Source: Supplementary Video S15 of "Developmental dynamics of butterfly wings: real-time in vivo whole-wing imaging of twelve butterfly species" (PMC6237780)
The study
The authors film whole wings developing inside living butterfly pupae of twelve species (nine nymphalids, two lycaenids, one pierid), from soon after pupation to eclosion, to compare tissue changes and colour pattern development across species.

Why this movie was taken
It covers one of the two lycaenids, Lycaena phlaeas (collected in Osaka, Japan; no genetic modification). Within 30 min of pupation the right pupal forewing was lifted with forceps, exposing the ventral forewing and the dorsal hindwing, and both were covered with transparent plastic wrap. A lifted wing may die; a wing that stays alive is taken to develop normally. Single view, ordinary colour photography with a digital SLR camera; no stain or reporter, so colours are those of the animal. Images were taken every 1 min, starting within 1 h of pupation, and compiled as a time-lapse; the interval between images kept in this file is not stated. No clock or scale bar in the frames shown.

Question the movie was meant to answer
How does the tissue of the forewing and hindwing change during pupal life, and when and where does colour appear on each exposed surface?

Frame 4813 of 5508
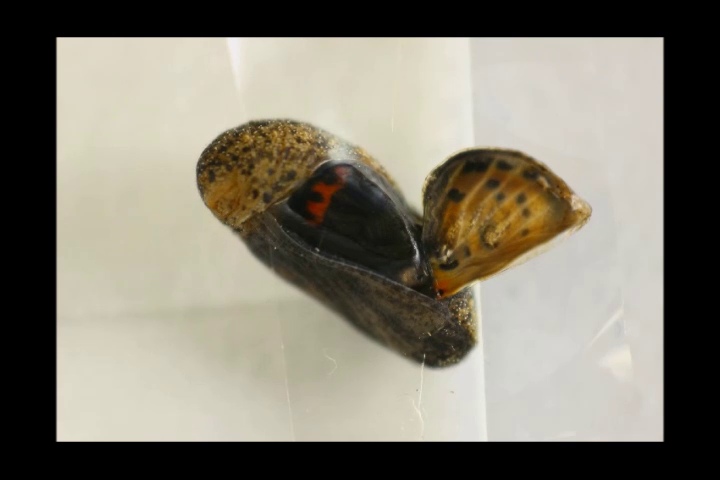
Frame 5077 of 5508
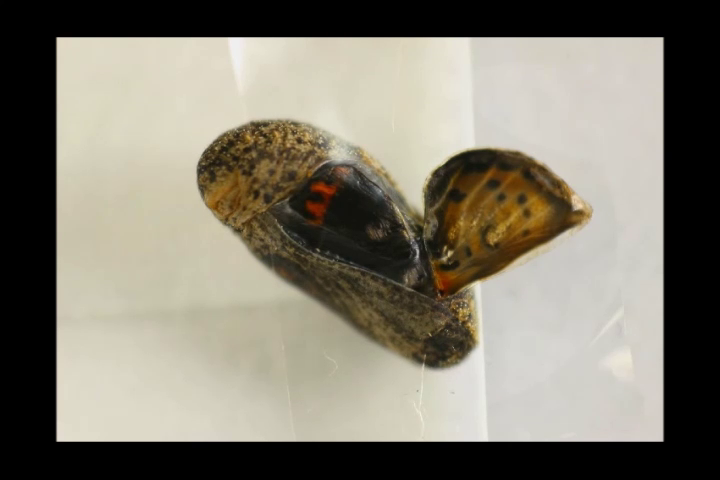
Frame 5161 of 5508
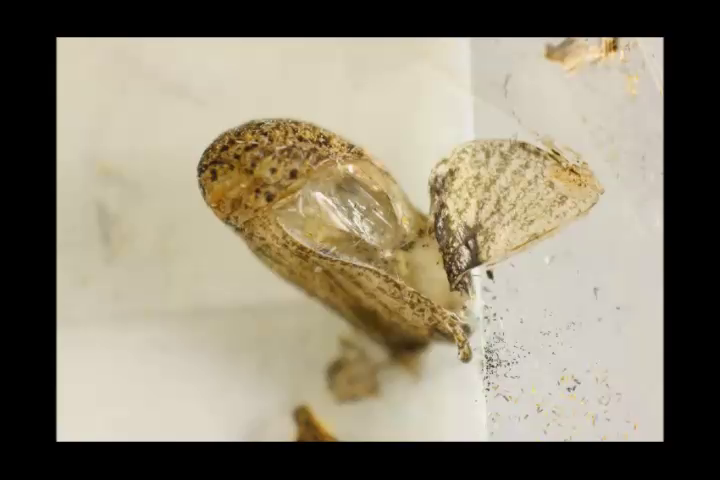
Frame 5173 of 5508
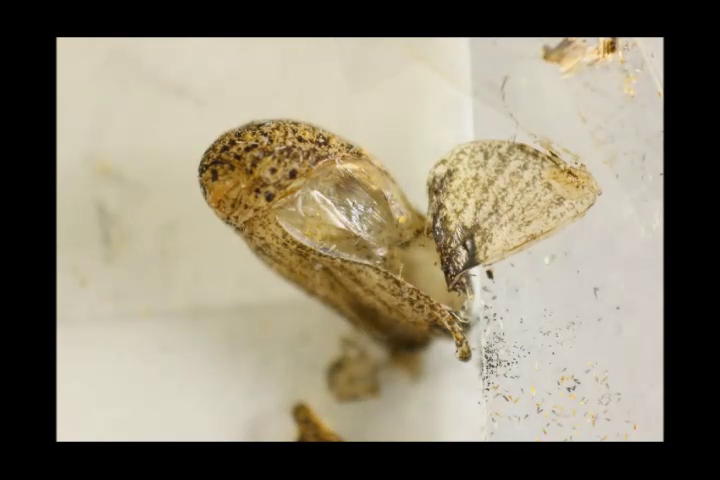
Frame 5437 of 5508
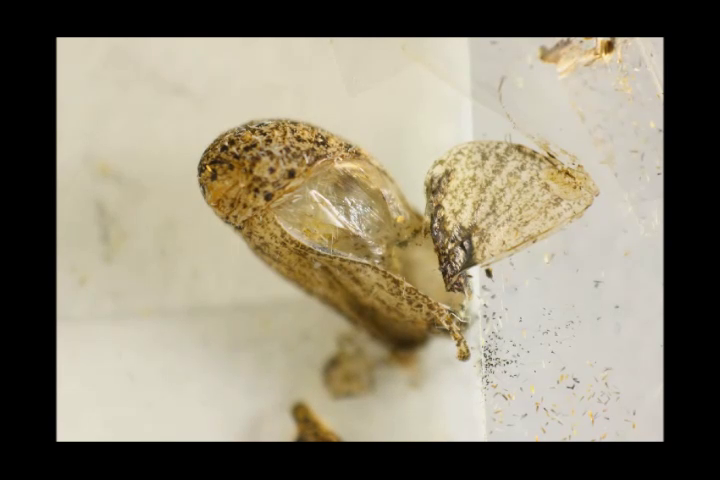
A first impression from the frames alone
A lightening front crosses the pupa just before eclosion and reaches the lifted wing last. Seen: by 5077 the ventral cases show their flecks again and the hindwing has creases and a pale central patch, while the forewing is still dark. Closer viewing in the earlier notes puts the order at body about 5050-5060, hindwing by about 5090 and forewing 5110-5140. Established: in other Lepidoptera moulting fluid is resorbed before eclosion. Inference: air replaces it under the old cuticle and spreads to the extended wing through its narrow hinge. The order would be a visible readout of fluid resorption in a live insect. Drying or small adult movements could contribute.

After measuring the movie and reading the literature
Pupa lightens patchily hours before butterfly emerges
In the last few hours before this butterfly emerges the darkened pupa turns paler region by region, a change seen in all six movies checked and most likely caused by the animal taking back the fluid under its old skin while air replaces it, although no air layer was seen directly and the order of regions differs between animals.

Untested first: no gas layer, fluid movement or humidity effect could be measured here, and no killed, fully coloured pupa was available. The cause below is therefore an inference.

Seen: pupae darken as adult pigments fill in beneath the old cuticle, and the dark phase ends a few hours before the adult leaves. In this Lycaena phlaeas the ventral cases recover their flecks, the hindwing's orange band brightens, a pale patch and creases appear, and the lifted forewing gains a pale rim. Half-change falls at frames 5047-5068 on the body, 5071-5090 on the hindwing and 5104-5106 on the forewing margin; eclosion comes between 5151 and 5161. At about 2 min per frame, inferred from panel numbers, the sequence starts some 3.5-4 h before eclosion.

Several measurements cut against the reader's picture. The forewing disc and costa darken slightly. A strip at the forewing apex lightens at 5056, before the hindwing. The inner forewing corner begins about when the hindwing does. Timing maps show separate blocks, not one travelling front.

The lightening occurs in 6 of 6 movies, covering four species: three L. phlaeas, one Zizeeria maha, one Pieris rapae and one Junonia almana. One of these was unoperated, so lifting is not required. One lifted forewing that never coloured (S16) did not lighten while its hindwing did; that is a single case. The order is not general: among four movies with both wings testable, the forewing is clearly later in two (S15 except its apex, S12), tied in one (S18) and led at its edge in one (S1). Body-first fails in S18 and S1 and is mixed in S16.

The best explanation is loss of moulting fluid and entry of air, so that scales and cuticle scatter light again (about 85%). MRI in an emperor moth reports sheath liquid resorbed just before eclosion and replaced by air. In the diamondback moth, the nearest known case, a metallic sheen on the scales before eclosion is attributed to full absorption of moulting fluid. Drying and adult movement may shape local details and are not fully excluded. The added claim that air enters the lifted wing last through its hinge is weak (about 15%).

The source paper names a pre-eclosion stage and prints lightened wings of J. almana and Z. maha; its L. phlaeas figure stops earlier. I did not open Fig. 10. The finding is real but a known process. Only the regional timings may be unprinted, and they differ between single animals.

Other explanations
1. Passive drying as sole cause, about 7%; as a local contributor, plausible. For: forewing edge leads in S1, early apex strip in S15. Against: present in 1 of 1 unoperated pupa, close to eclosion in 6 of 6, absent in the 1 uncoloured lifted wing. Not excluded: no killed, coloured pupa was available, and the uncoloured S16 wing may have dried long before.
2. Adult movement or wing separating from the cuticle, sole cause about 5%, contributor about 20%. For: hindwing creases in S15, abdominal stretching in S18, small movement in S1. Against: outlines stay fixed by eye in S15 and S12 while brightness changes; movement under the cuticle was not tracked.
3. Late pigment or scale maturation, below 3%. Against: orange, black and cuticle regions all brighten after a dark plateau.
4. Exposure, lamp or focus, below 1%. Against: background within 1% in S15 and regions change at different frames; background was measured only in S15.

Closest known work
Nearest: PMC8950211 (Plutella xylostella; passages read): before eclosion, intersegmental membranes inflate and pharate adult scales show a metallic reflection because moulting fluid is fully absorbed, 62 min. Same: a visible change just before eclosion, attributed to fluid absorption. Differs: moth, no region-by-region order, no lifted wing.
PMC8776771 (Saturnia pavonia MRI; passages read): sheath liquid rapidly resorbed shortly before eclosion, its volume replaced by air. Same: process and timing. Differs: MRI, no colour readout. It cites Cornell & Pan 1983 on Manduca, which I did not open.
PMC6237780 (source; passages and figures): shows the lightened stage in two other species.
Left as new: only the regional timings, which are not consistent between animals.

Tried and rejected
Exposure or splice artefact in S15 (rejected). Wing lifting as a requirement (rejected by the one unoperated pupa, S17). A single front through the hinge (not supported). A general 'lifted wing last' rule (2 of 4 clear, 1 tie, 1 reversed). Unreliable values, not used: S1 abdomen 50% time (net change only +0.6 because it darkens and moves first), S15 thorax 90% time (5151; trace overshoots), S17 head region (change +4.6, noise 0.74).

